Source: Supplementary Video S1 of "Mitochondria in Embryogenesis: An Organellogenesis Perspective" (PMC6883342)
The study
The authors follow the mitochondrial network in zebrafish embryos after gastrulation, mainly in the developing muscle of the somites, and ask how its organisation relates to tissue formation.

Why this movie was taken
It is part of the basic description of mitochondria in normal development, with no drug or genetic depletion mentioned. A live, anaesthetised embryo carrying the transgene actc1b:tomm20-ZsGreen was filmed on a double-illumination inverted light-sheet microscope. Green is Tomm20, a mitochondrial outer membrane protein, tagged with ZsGreen and expressed from a muscle-specific alpha-actin promoter, so only mitochondria in muscle-lineage cells are labelled. There is a single panel and a single colour. The printed clock gives hours:minutes post-fertilization (hpf), from 21:15 to 39:27 in the usable frames; the paper states 20 to 40 hpf. The frame interval, scale and orientation of the embryo are not given, nor is it stated whether frames are single planes or projections.

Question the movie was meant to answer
How is the labelled mitochondrial signal distributed in the developing muscle, and does this change over time or differ along the body axis?

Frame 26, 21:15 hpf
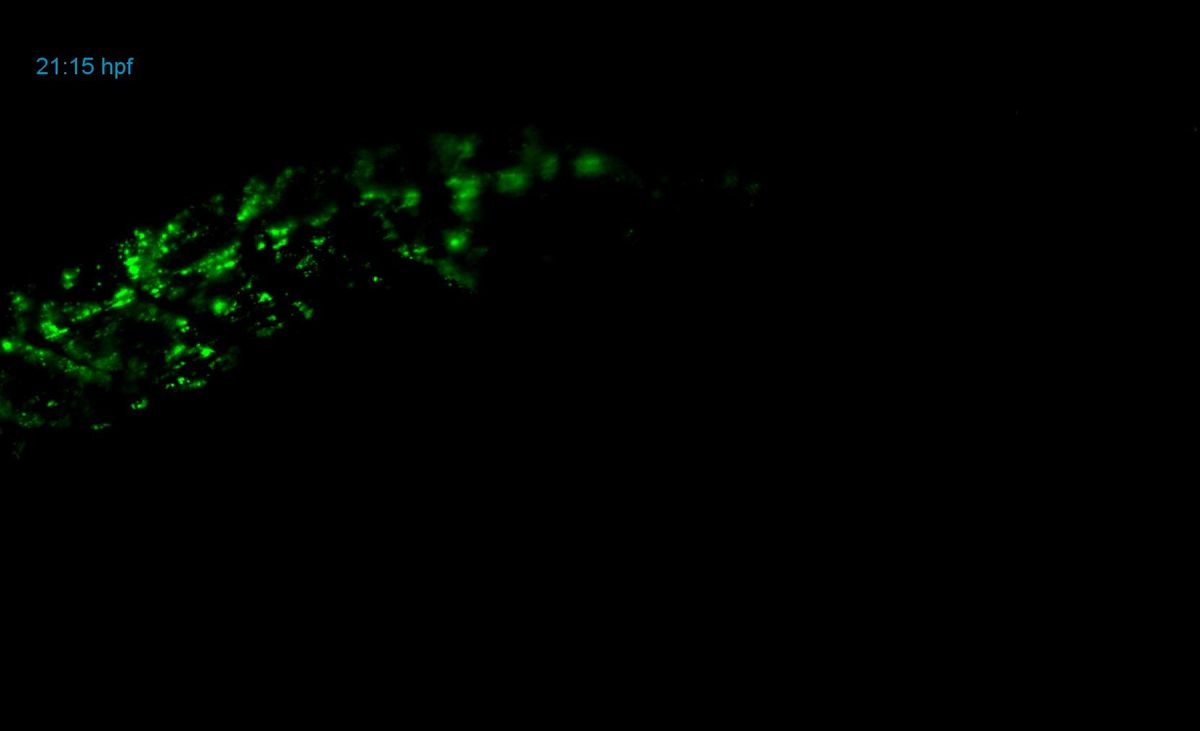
The embryo is building its trunk and tail muscle. Somites form in head-to-tail order, and within each one muscle precursors elongate between the somite boundaries, assemble myofibrils and, in the fast lineage, fuse into multinucleate fibres. Mitochondria supply ATP and buffer calcium for this work, and in mature fibres they become aligned with the contractile apparatus. Tomm20-ZsGreen marks their outer membrane only where the alpha-actin promoter is active, so the signal reports both that a cell has entered muscle differentiation and where its mitochondria lie. The movie asks how that distribution matures with time and along the body axis.

At 21:15 hpf, when zebrafish are normally still adding their last somites, differentiation is graded along the axis. One stretch of the trunk holds many labelled cells, their mitochondria in bright clumps and short streaks, some lying along what are probably elongating fibres. Farther along, label falls to a few blurred blocks and then scattered specks. The sparse end is therefore probably the younger, tailward one. Depth exaggerates the gradient, though: from 20:00 to about 20:45 a separate labelled cluster, probably tail muscle, lay beyond a dark stretch, then faded from view. Dark gaps between labelled cells suggest uneven reporter expression, perhaps mosaic, so unlabelled areas need not lack muscle or mitochondria. Continuous, regularly aligned mitochondrial arrays are not yet evident.

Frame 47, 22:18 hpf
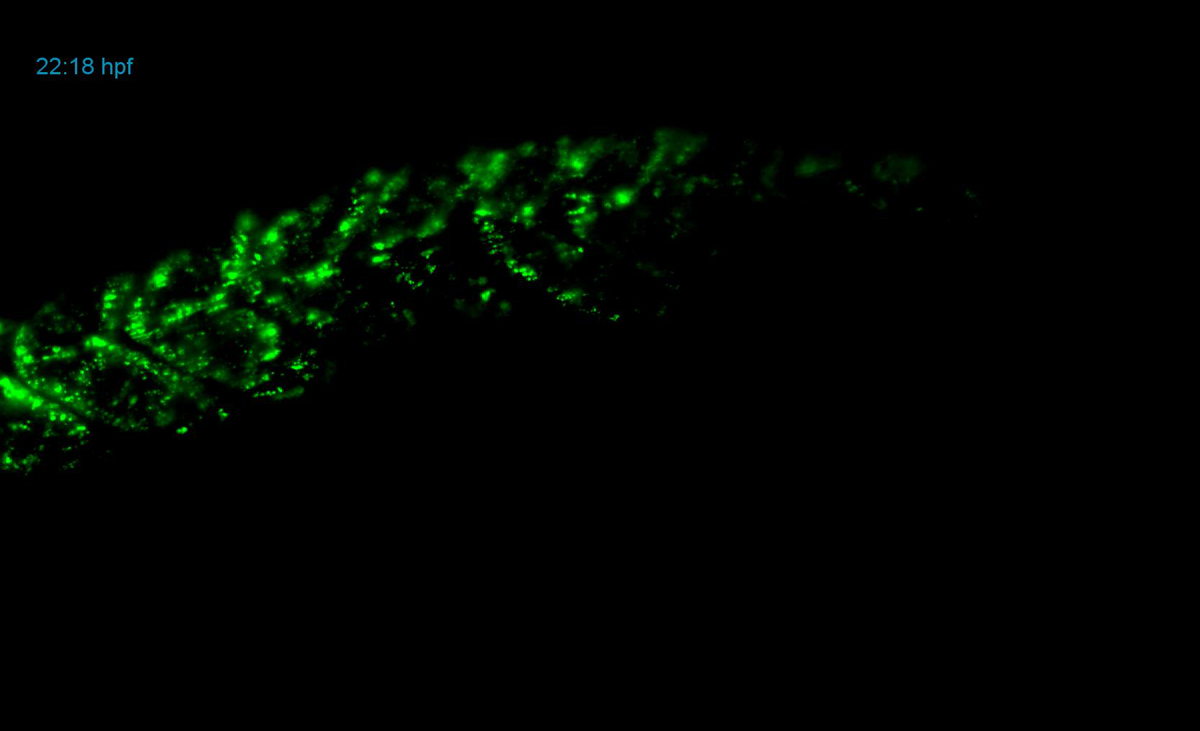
The embryo is lengthening its trunk and tail while more myotome cells activate the muscle reporter. Labelled segments move steadily tailward, and those nearer the tail appear to move farther than those toward the head. This fits axis elongation or straightening better than drift alone, although changes in pose or imaging depth could contribute. Faint blocks and specks now lie beyond the earlier limit, while segments behind them hold many more resolved mitochondria. That supports the earlier head-to-tail reading: younger segments have only weak Tomm20-ZsGreen, and older ones have had longer to accumulate it.

Within the older segments, mitochondria form beaded rows and curved bands that better outline the oblique, chevron-like myotomes, with finer puncta scattered between. Some rows may follow elongating muscle cells or gather near somite boundaries, but neither is labelled. The clearer outlines could reflect accumulating reporter, redistribution or sharper focus. The network remains patchy, so the change shows more detectable mitochondria, not necessarily mitochondrial biogenesis.

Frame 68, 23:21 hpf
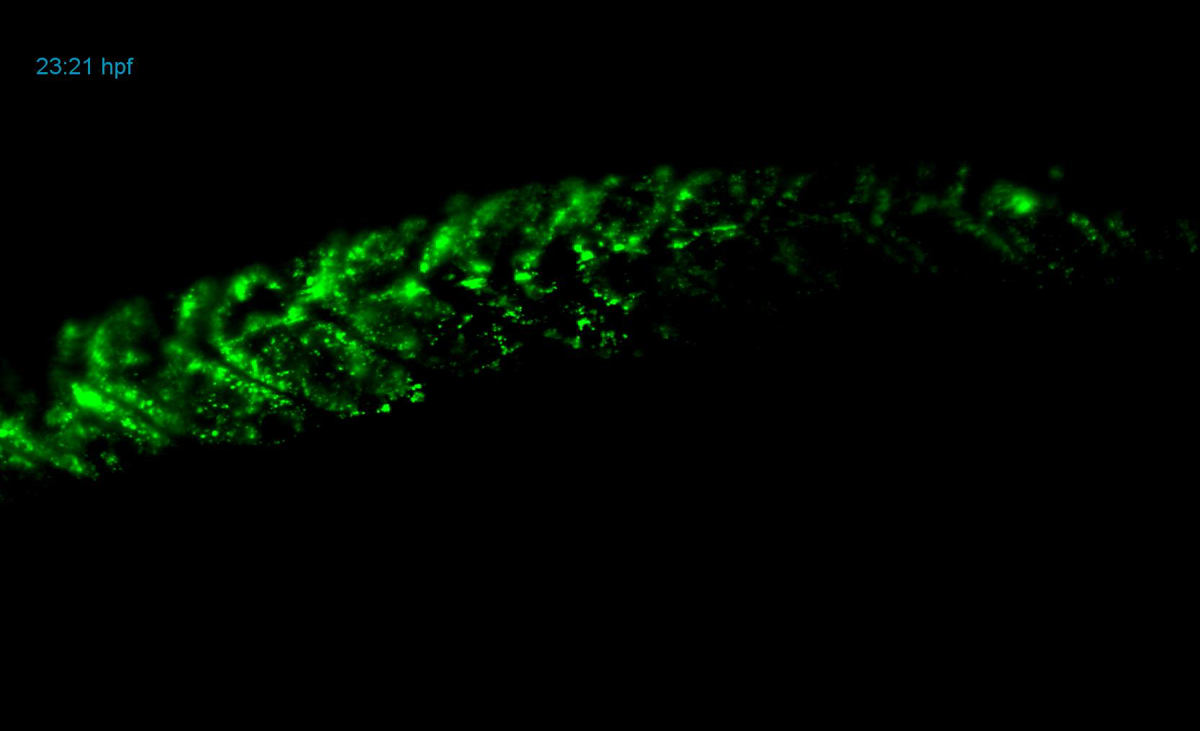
The myotomes are taking on a clearer segmental pattern as differentiating muscle cells fill the space between somite boundaries. In the older trunk, beaded rows of Tomm20-ZsGreen mitochondria persist along both sides of narrow, unlabelled oblique gaps. These gaps are probably myosepta, with mitochondria close to the fibre ends abutting them. Between the gaps, scattered puncta become more numerous and one bright curved cluster gives way to finer puncta, perhaps through redistribution or a shift in the depth sampled.

Toward the tail, faint blocks resolve into chevron-like rows of puncta, with label still weaker than in the trunk. Most of this change comes abruptly between 22:48 and 23:00, too fast and too extensive to be reporter accumulation alone; young segments probably also came into better focus. They already had labelled mitochondria, so the earlier faintness overstated the maturation gradient. The whole embryo shifts tailward, but segments near the tail travel about half as far again as those toward the head. The labelled axis therefore lengthens by nearly 4% in this hour, much as it did in the last, which favours axis elongation or straightening on top of whole-embryo movement.

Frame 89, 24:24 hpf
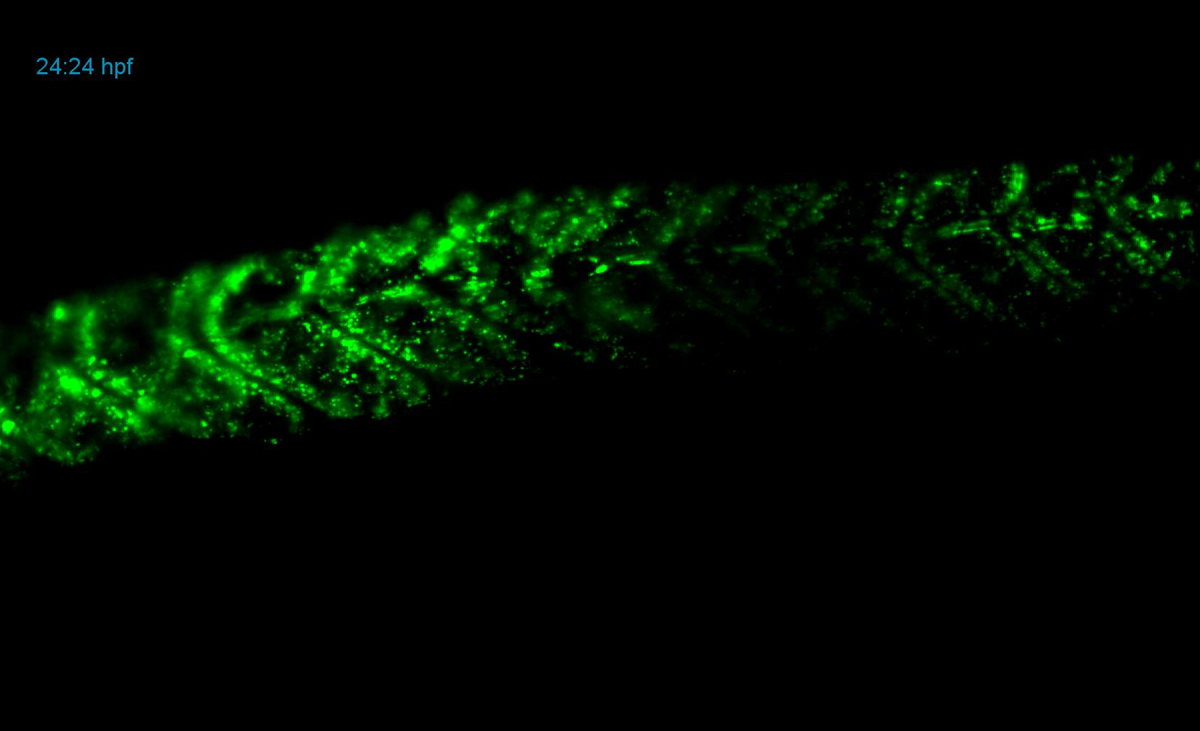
The posterior myotomes now show recognisable chevrons, their apices pointing headward, while the bend between trunk and tail opens. The trunk ends almost where it began only because the whole field jumps headward at 23:27 and again at 23:51, probably through recentring; between the jumps every segment keeps moving tailward. Tail chevrons draw away from trunk ones steadily throughout, lengthening the labelled axis by about 4% in the hour. So even a stretch fits axis elongation or straightening better than a change of depth.

Within the tail segments, rows of Tomm20-ZsGreen puncta line the oblique boundaries, and short axial streaks appear near the chevron apices. These streaks probably trace mitochondria along elongated fibres near the future horizontal myoseptum, possibly muscle pioneers, though cell identity is unmarked. In the older trunk, another unlabelled oblique gap becomes flanked by puncta, extending the pattern of mitochondria near fibre ends.

Label is now weaker in the segments between trunk and tail than in the tail itself, so brightness does not simply track segment age; sampling depth or mosaic expression probably contributes.

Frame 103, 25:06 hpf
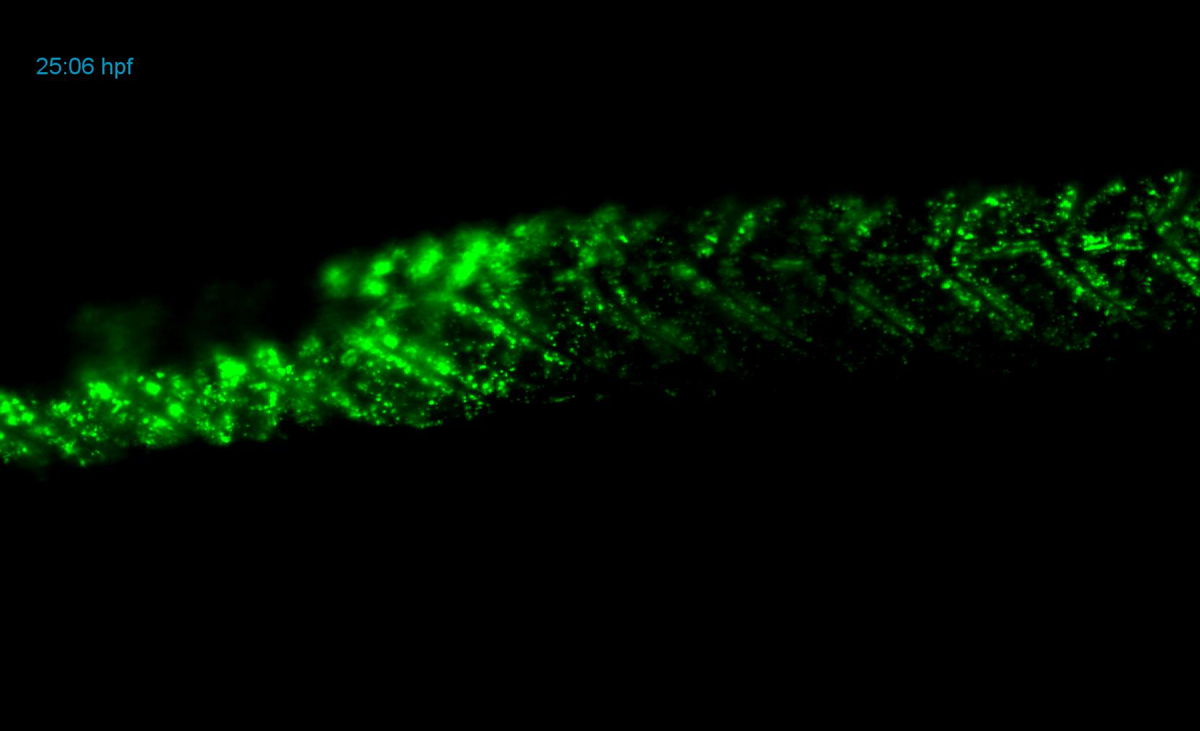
The trunk probably rolls or bends relative to the light sheet, changing which muscle is sampled. Between 24:33 and 24:36, the oldest segments lose most of the signal from one half of their myotomes, including the bright curved band, leaving only a faint haze. Three minutes is too short for so many cells to clear a stable outer-membrane reporter, and the haze suggests muscle that is still present but out of focus. The coarser clumps beside it are probably blur too, so they are not evidence of mitochondrial fusion or swelling.

The intermediate segments, weakly labelled before, now show chevrons with paired rows of Tomm20-ZsGreen puncta flanking narrow oblique gaps. This supports sampling depth as a major reason for their earlier weakness, and extends the arrangement of mitochondria near probable fibre ends through more of the axis. Short axial streaks persist near the tail chevron apices. Tail landmarks again move farther tailward than trunk ones, lengthening the labelled axis by about 2% in 42 minutes. The stretch shows no jump when the sampled depth changes, so elongation or straightening remains its likelier cause.

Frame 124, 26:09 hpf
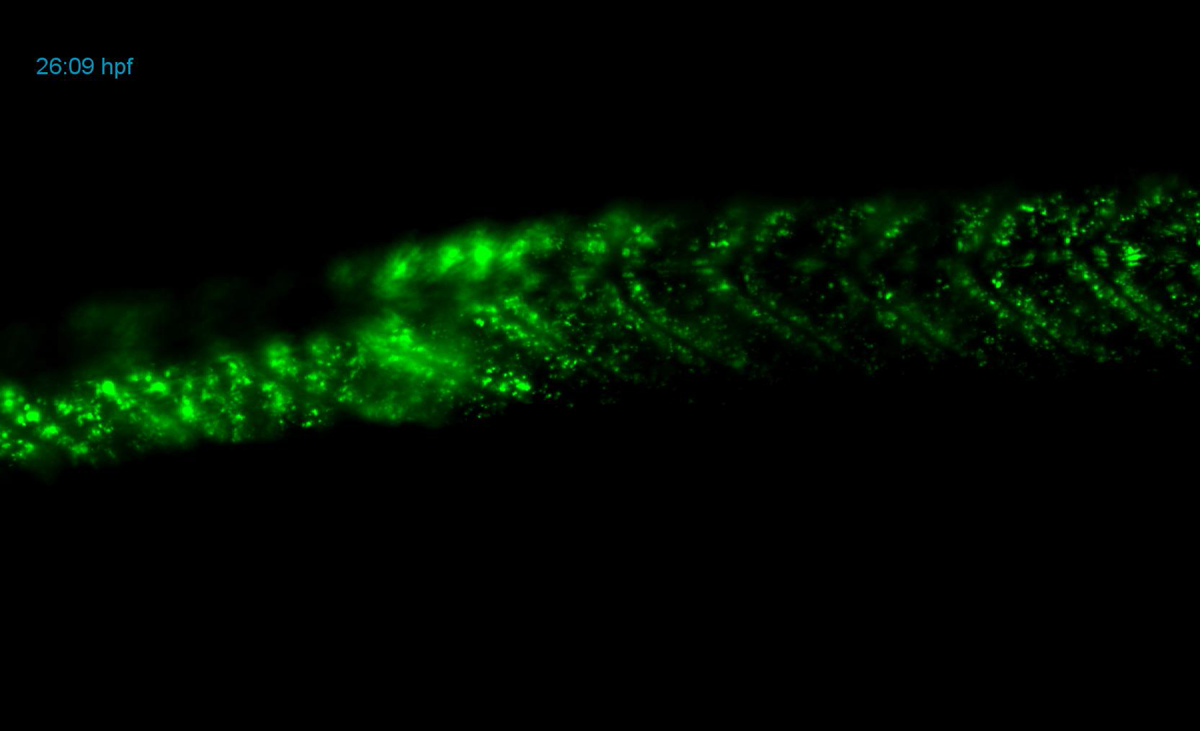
The myotomes keep their chevron pattern, with little clear maturation this hour. Paired rows of Tomm20-ZsGreen puncta still flank the oblique gaps through the intermediate and tail segments, so mitochondria near the probable fibre ends look like a lasting arrangement rather than a passing one. Tail segments draw steadily away from trunk ones, lengthening the labelled axis by nearly 3%, so elongation or straightening continues while the muscle pattern holds.

One older trunk myotome loses its crisp puncta by 25:18, regains many by 25:27, then turns hazy again from 25:36. Its neighbour on the tail side keeps sharp puncta. Mitochondria are unlikely to disperse and reform so quickly in one segment, so small bends or twitches probably move this muscle through the focal plane; twitching is plausible at this age but depends on the depth of anaesthesia. The tail's axial streaks also become less distinct, leaving fibre alignment there unresolved.

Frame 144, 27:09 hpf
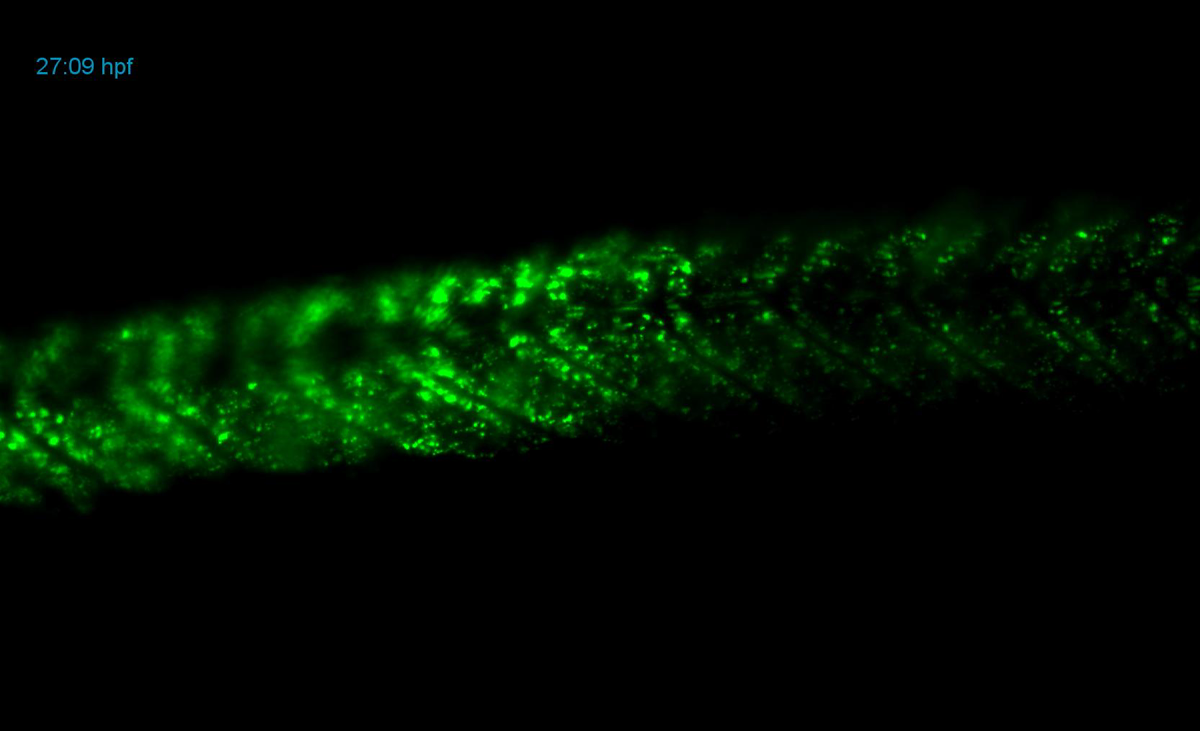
The older trunk muscle comes back into the sampled depth, probably because the embryo rolls or bends back relative to the light sheet. The half of the myotomes that had gone dark regains broad, blocky Tomm20-ZsGreen signal, mostly between 26:18 and 26:39, across several segments at once. So coordinated a return supports the earlier view that this muscle was out of focus and had not lost its mitochondria. An unlabelled space remains between the two halves, perhaps tissue around the midline.

The hazy trunk myotome now resolves into paired rows of mitochondria flanking a narrow oblique gap, and this persists to 27:09. The arrangement near probable fibre ends therefore extends into older muscle. Faint axial streaks near a more tailward chevron apex hint at mitochondria lying along fibres.

Tail chevrons dim and move somewhat farther tailward than trunk ones, carrying the tailmost labelled cluster out of view. Elongation may contribute, but the dimming suggests tilt, not mitochondrial loss.

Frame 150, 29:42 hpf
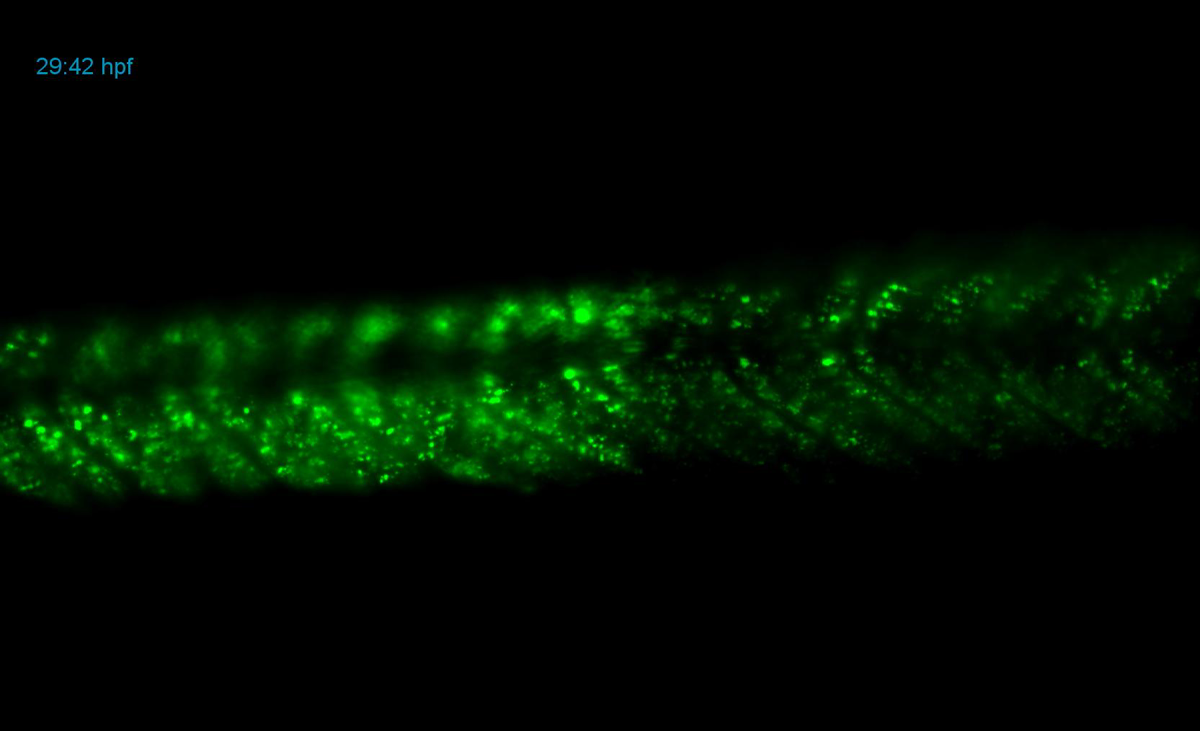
The embryo's trunk settles into a straighter, more level pose. No frames cover 27:12 to 28:42, so changes across that hour and a half cannot be timed. The older myotomes now appear as two labelled halves separated by a nearly continuous unlabelled axial band, where muscle signal had bridged parts of it. The band clears gradually from 28:57, and muscle on both sides changes with it, so a slow roll or deeper sampling is likely; the band may be notochord or other midline tissue, but neither is labelled.

In one half, the older myotomes fill with scattered Tomm20-ZsGreen puncta over a haze, while the prominent paired rows beside an oblique gap fade after 28:42. Mitochondria could be spreading from fibre ends along the fibres as muscle matures, but a change of depth explains it as well.

Tail chevrons keep their puncta-lined gaps, so that arrangement persists there, and they again move farther tailward than trunk ones. Short axial streaks flicker near the chevron apex at the trunk–tail transition, consistent with mitochondria lying along fibres, yet extended aligned arrays are still not evident.

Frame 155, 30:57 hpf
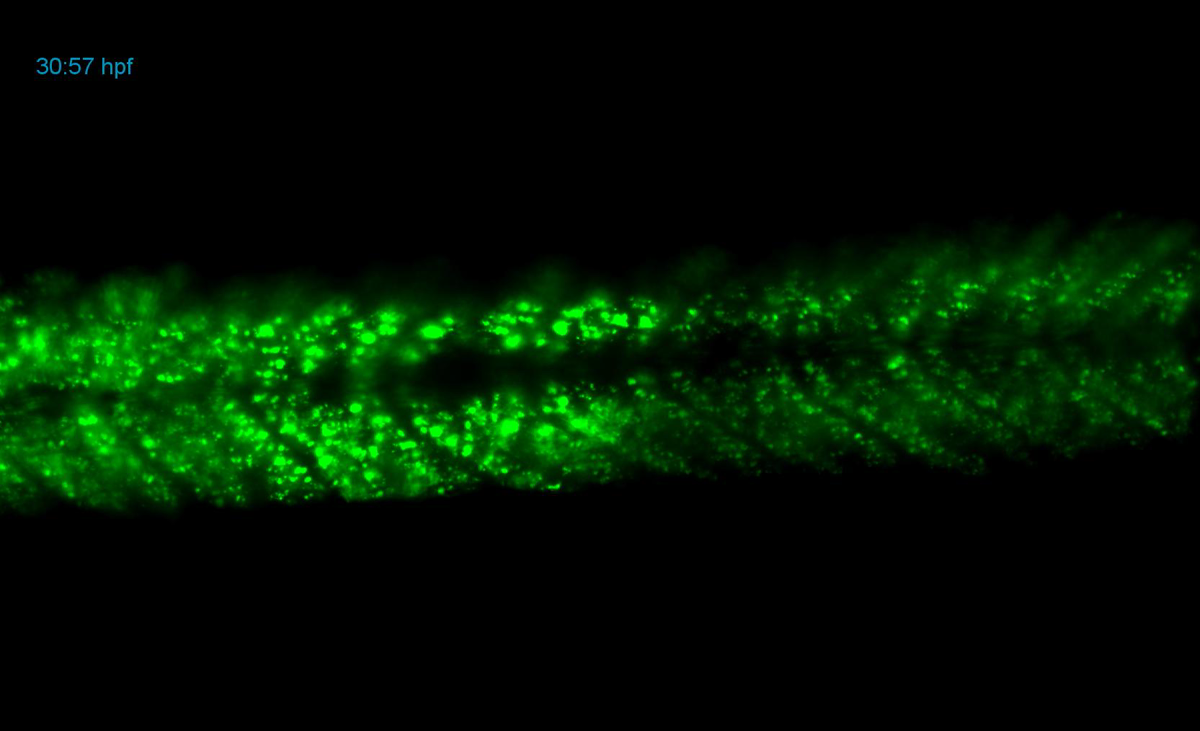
The older trunk myotomes come back into the sampled depth, and their arrangement proves largely unchanged. Between 29:42 and 29:57, both halves sharpen together and paired rows of Tomm20-ZsGreen puncta again flank the oblique gaps. This weakens my suggestion that mitochondria were spreading away from the fibre ends; the rows had more likely gone out of focus.

Near the head end, columns of puncta then cross the axial band at the chevron apices, and by 30:57 muscle signal nearly closes the band there while it stays open farther tailward. A gradual tilt toward more superficial muscle overlying the midline would produce this.

Many mid-trunk clumps stay coarse beside fine, sharp puncta, so blur alone may not explain them. They could be clustered mitochondria, around nuclei for example, or clustering promoted by ZsGreen, which tends to form tetramers. Tail segments keep finer puncta and gain hazy oblique bands along one outer margin, through tilt or myotome growth. Tail segments also draw farther from trunk ones, lengthening the labelled axis by about 2%. That fits slow elongation, although the tilt could add to it.

